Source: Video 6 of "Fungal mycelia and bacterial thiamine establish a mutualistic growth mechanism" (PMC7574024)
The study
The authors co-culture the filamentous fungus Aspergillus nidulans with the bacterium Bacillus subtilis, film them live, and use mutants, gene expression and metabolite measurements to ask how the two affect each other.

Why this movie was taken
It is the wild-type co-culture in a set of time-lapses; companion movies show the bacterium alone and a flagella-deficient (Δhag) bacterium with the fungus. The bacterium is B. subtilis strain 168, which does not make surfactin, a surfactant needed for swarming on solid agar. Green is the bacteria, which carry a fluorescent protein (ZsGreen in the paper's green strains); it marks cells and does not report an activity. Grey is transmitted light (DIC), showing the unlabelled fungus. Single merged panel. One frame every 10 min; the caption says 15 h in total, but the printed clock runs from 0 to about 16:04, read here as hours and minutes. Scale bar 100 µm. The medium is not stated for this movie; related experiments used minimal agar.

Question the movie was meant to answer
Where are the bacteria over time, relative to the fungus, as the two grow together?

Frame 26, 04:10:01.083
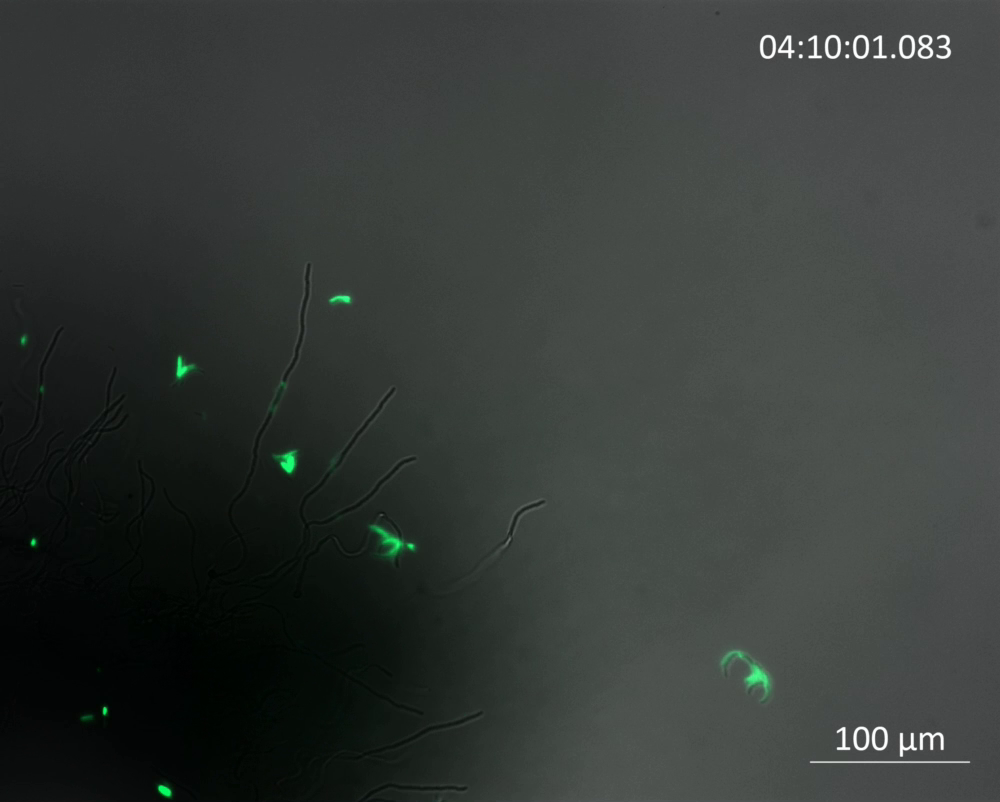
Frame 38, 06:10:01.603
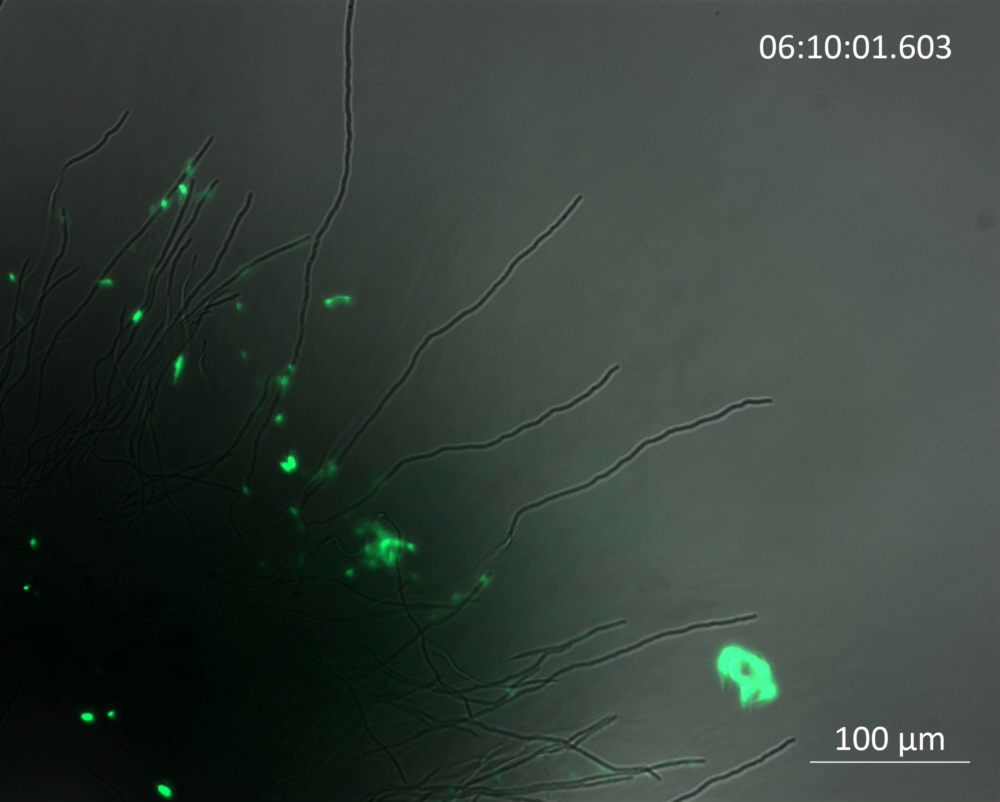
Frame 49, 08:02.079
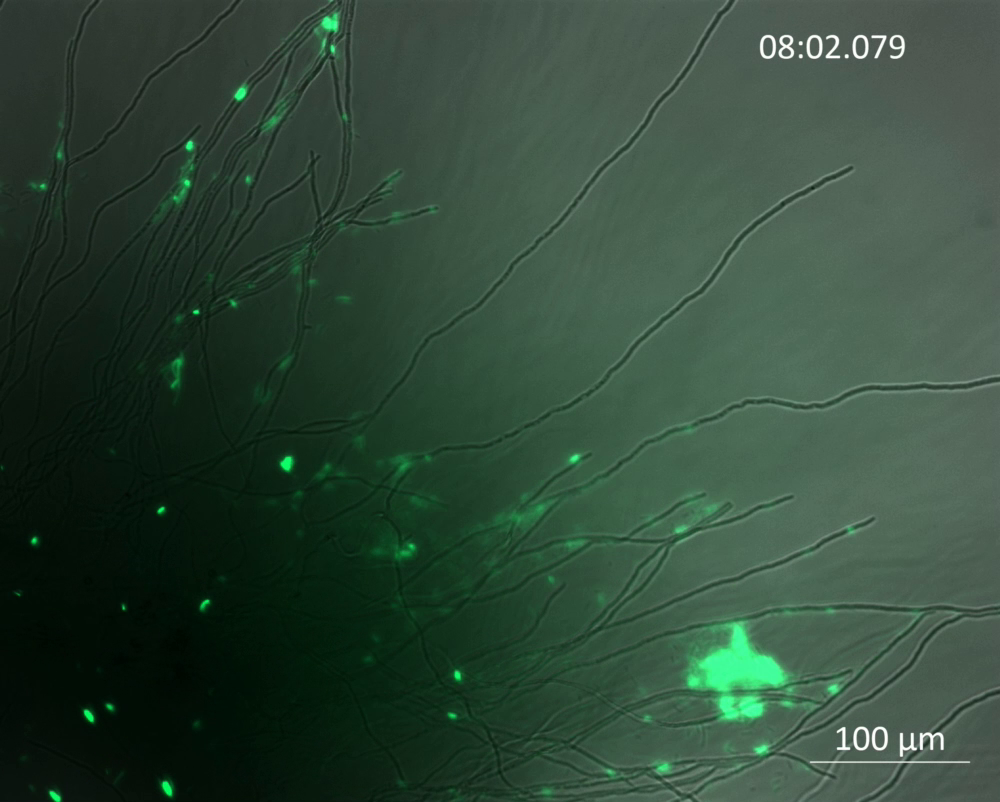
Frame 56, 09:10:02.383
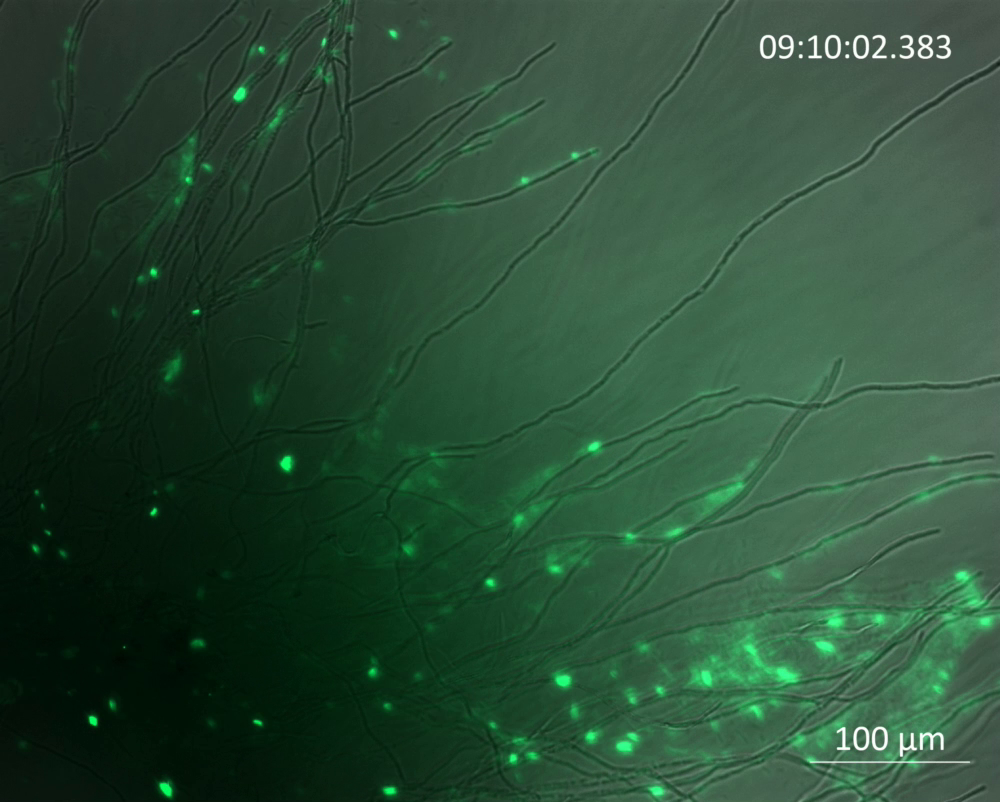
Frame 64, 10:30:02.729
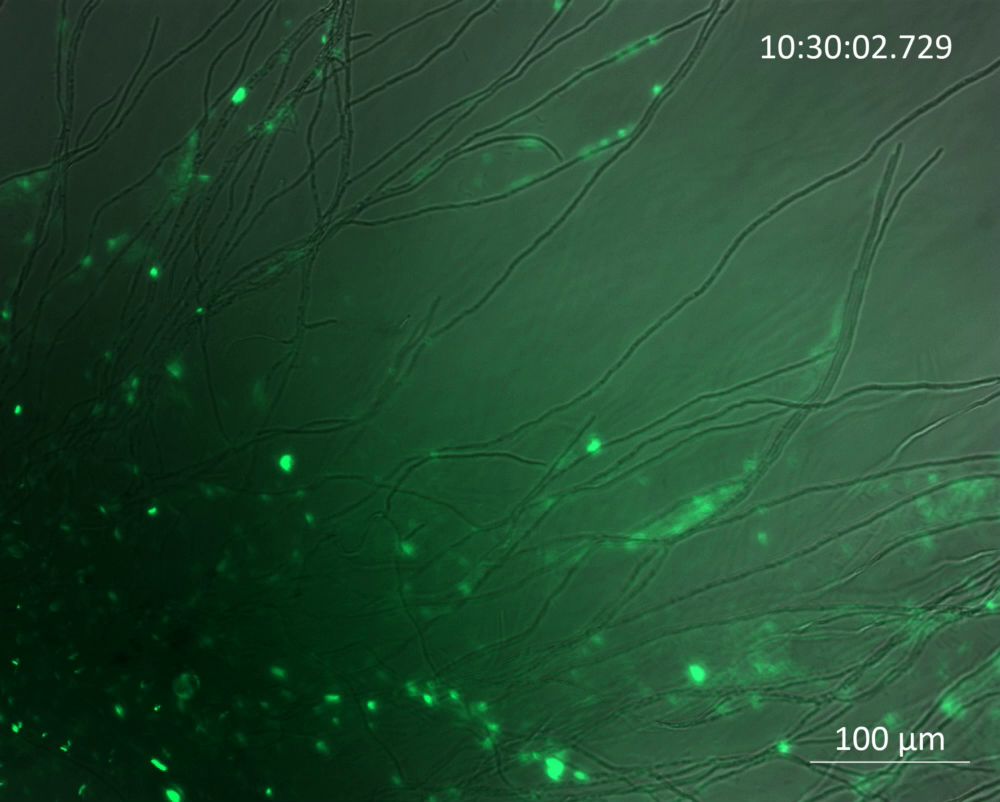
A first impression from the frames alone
A compact colony breaks up within about half an hour, hours into growth, once hyphae have bridged it. Frames: the colony grows compactly for over 6 h. Hyphae then pass beside it and cross it. It is still a dense body at 8:10, fragmented at 8:40 and spread through the gap by 9:00. There is a lag of about an hour or more between first hyphal passage and collapse, then a fast transition. Inference: this looks like a threshold, either a liquid film that has to connect or a switch from chains to separate motile cells, more than a gradual leak. Division alone is too slow. A lag followed by abrupt release is not explained by simple wetting on contact, which might act at once.

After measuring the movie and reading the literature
One bacterial clump leaks, then falls apart
In one of five Bacillus clumps in this movie, cells appear to begin leaking soon after a fungal thread enters, and about 90 minutes later the clump falls apart within 20-30 minutes; the other four clumps follow different timetables, and a similar leak-then-mass order was already described for another bacterium and fungus.

What is untested comes first. These movies carry no marker for liquid, no motility reporter and no matched control, and one frame per 10 min cannot resolve single release events. Why the colony breaks up is inference.

What is seen is one clear event. Bacillus subtilis 168 cannot swarm on agar, and the distant cell grows into a compact clump. A hypha enters it at 7:10, frame 44. Its largest connected part falls from 3756 to 332 pixels between frames 53 and 55, without stage drift or lost focus. This quick collapse soon after entry occurs in 1 of the 5 resident colonies.

The idea of a closed clump until a threshold does not hold well. The clump bulges along the hypha from frame 45 and detached spots lie beside it by 48. Signal outside rises at every frame from 46 to 54, and growth-corrected apparent loss goes from 5-10% to 40% per 10 min. These numbers are soft: the outside region contains arriving bacteria, the inside is saturated, and the halo was growing before entry. A growing leak with a quick failure fits best; a mostly gradual loss remains possible.

The other four colonies limit the claim. Of the two that a hypha entered, both leak before the main loss, but the near one starts at least 60 min after entry and empties over about 80 min. The top one is untouched, waits about 3 h some 12 um from a hypha and then empties in about 30-40 min, although it had been dimming. The ring and left colonies lose part and keep a body for hours. Contact is thus neither required nor enough.

The fungus and flagella matter, with one movie each. Alone, the bacteria form chains that merge into a sheet, at a slower growth rate. Without flagellin, clumps remain among hyphae for hours and one smears over about 3.5 h; its total signal does not fall and some material reaches 280 um.

The best reading is edge cells swimming off in liquid at hyphae, then the rest following. The same order, pioneers and then a mass, was described for Serratia meeting Mucor. The source paper shows the clump before and after in Fig 2B and reports dispersal, flagella dependence and probable water, but the passages read do not describe break-up. What is left as new is a timing in one colony and the unequal timing among five. Faster, unsaturated imaging with a liquid marker and a flagellin reporter would decide the cause.

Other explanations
Rivals are not exclusive, so the percentages need not add to 100.

1. Sharp film-connection threshold as the sole cause, about 15%. For: loss of 40% in one frame in the distant colony; the top colony waits about 3 h beside a hypha, roughly 12 um away by eye, then goes from 152 (frame 46) to 42 (48) and 14 (50), with rods between it and the hypha. Against: bulging and shedding before the collapse; the top colony's signal had already drifted from about 210 (frame 20-28) to 152 and its saturated pixels had reached 0 by frame 38, so its wait was not fully silent and focus or loss of brightness may contribute. Liquid is not visible.

2. Switch from chains to separate motile cells, about 25% as a contributor. For: joined filaments in monoculture and early here, separate cells later. Against: different colonies lose cells at different times, and motile cells are already on hyphae by frames 18-20. No reporter; not excluded.

3. Mechanical cleaving by the hypha, about 10%. For: the body is visibly split at frames 45-48. Against: top colony untouched; Δhag clumps not quickly scattered.

4. Gradual shedding with no real acceleration, about 15%. For: outside signal is nearly linear (R2 0.975) and saturation can make thinning look like a cliff. Against: body failure at four thresholds in frames 53-55.

5. Colony age, size or nutrient, about 5-10%. Colonies of very different brightness empty (about 200 and 1370). The monoculture is not age- or growth-matched, so it does not exclude this firmly.

6. Imaging artefact as the whole cause, <5%. No drift or lost focus for the distant colony; background green rises 0 to 58 over the movie and saturation distorts timing.

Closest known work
PMC5780524 (opened, passages), nearest. Serratia proteamaculans and Mucor on agar, many contacts: the colony meets liquid around hyphae, pioneer cells at the edge change rapidly from stationary to motile, then a mass of swimming cells colonises the hyphae (Fig 2g, 32 min). Same: order of events, flagella. Left as new here: the organisms, a roughly 90 min entry-to-collapse time in one colony, near-complete emptying, and unequal timing among five colonies. The mechanism is not new.

PMC13637486 (opened, passages): Pseudomonas putida on Pythium hyphae found only in liquid patches; movement depends on connected liquid. No colony break-up in the passages read.

PMC7798453 (opened, passages): B. subtilis attaching to A. niger hyphae needs matrix and not flagella; motility genes fall 3 h after attachment. Opposite step, shaken liquid.

PMC4725831 and PMC9476585 (not opened; search openings only): film thickness and connection control flagellar movement; printed films support dispersal without fungus.

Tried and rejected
A wrong colony centre and wrong positions for the near and ring colonies were redone. A DIC texture test for a liquid edge was discarded because hyphae grow into the patch. One script stopped before the loss calculation and was rerun. The Δhag comparison was weaker than first stated: its top-clump total signal did not fall (201 at frame 69, 236 at 89) while saturated pixels went 796 to 179 between frames 65 and 85, so it spread rather than emptied, and the farthest bright object moved from 198 to about 280 um after frame 73. Early in that movie clumps also shift and merge, so they are not fixed colonies. Videos 9 and 10 had no separable colonies. Seven searches gave no closer match than Serratia with Mucor.

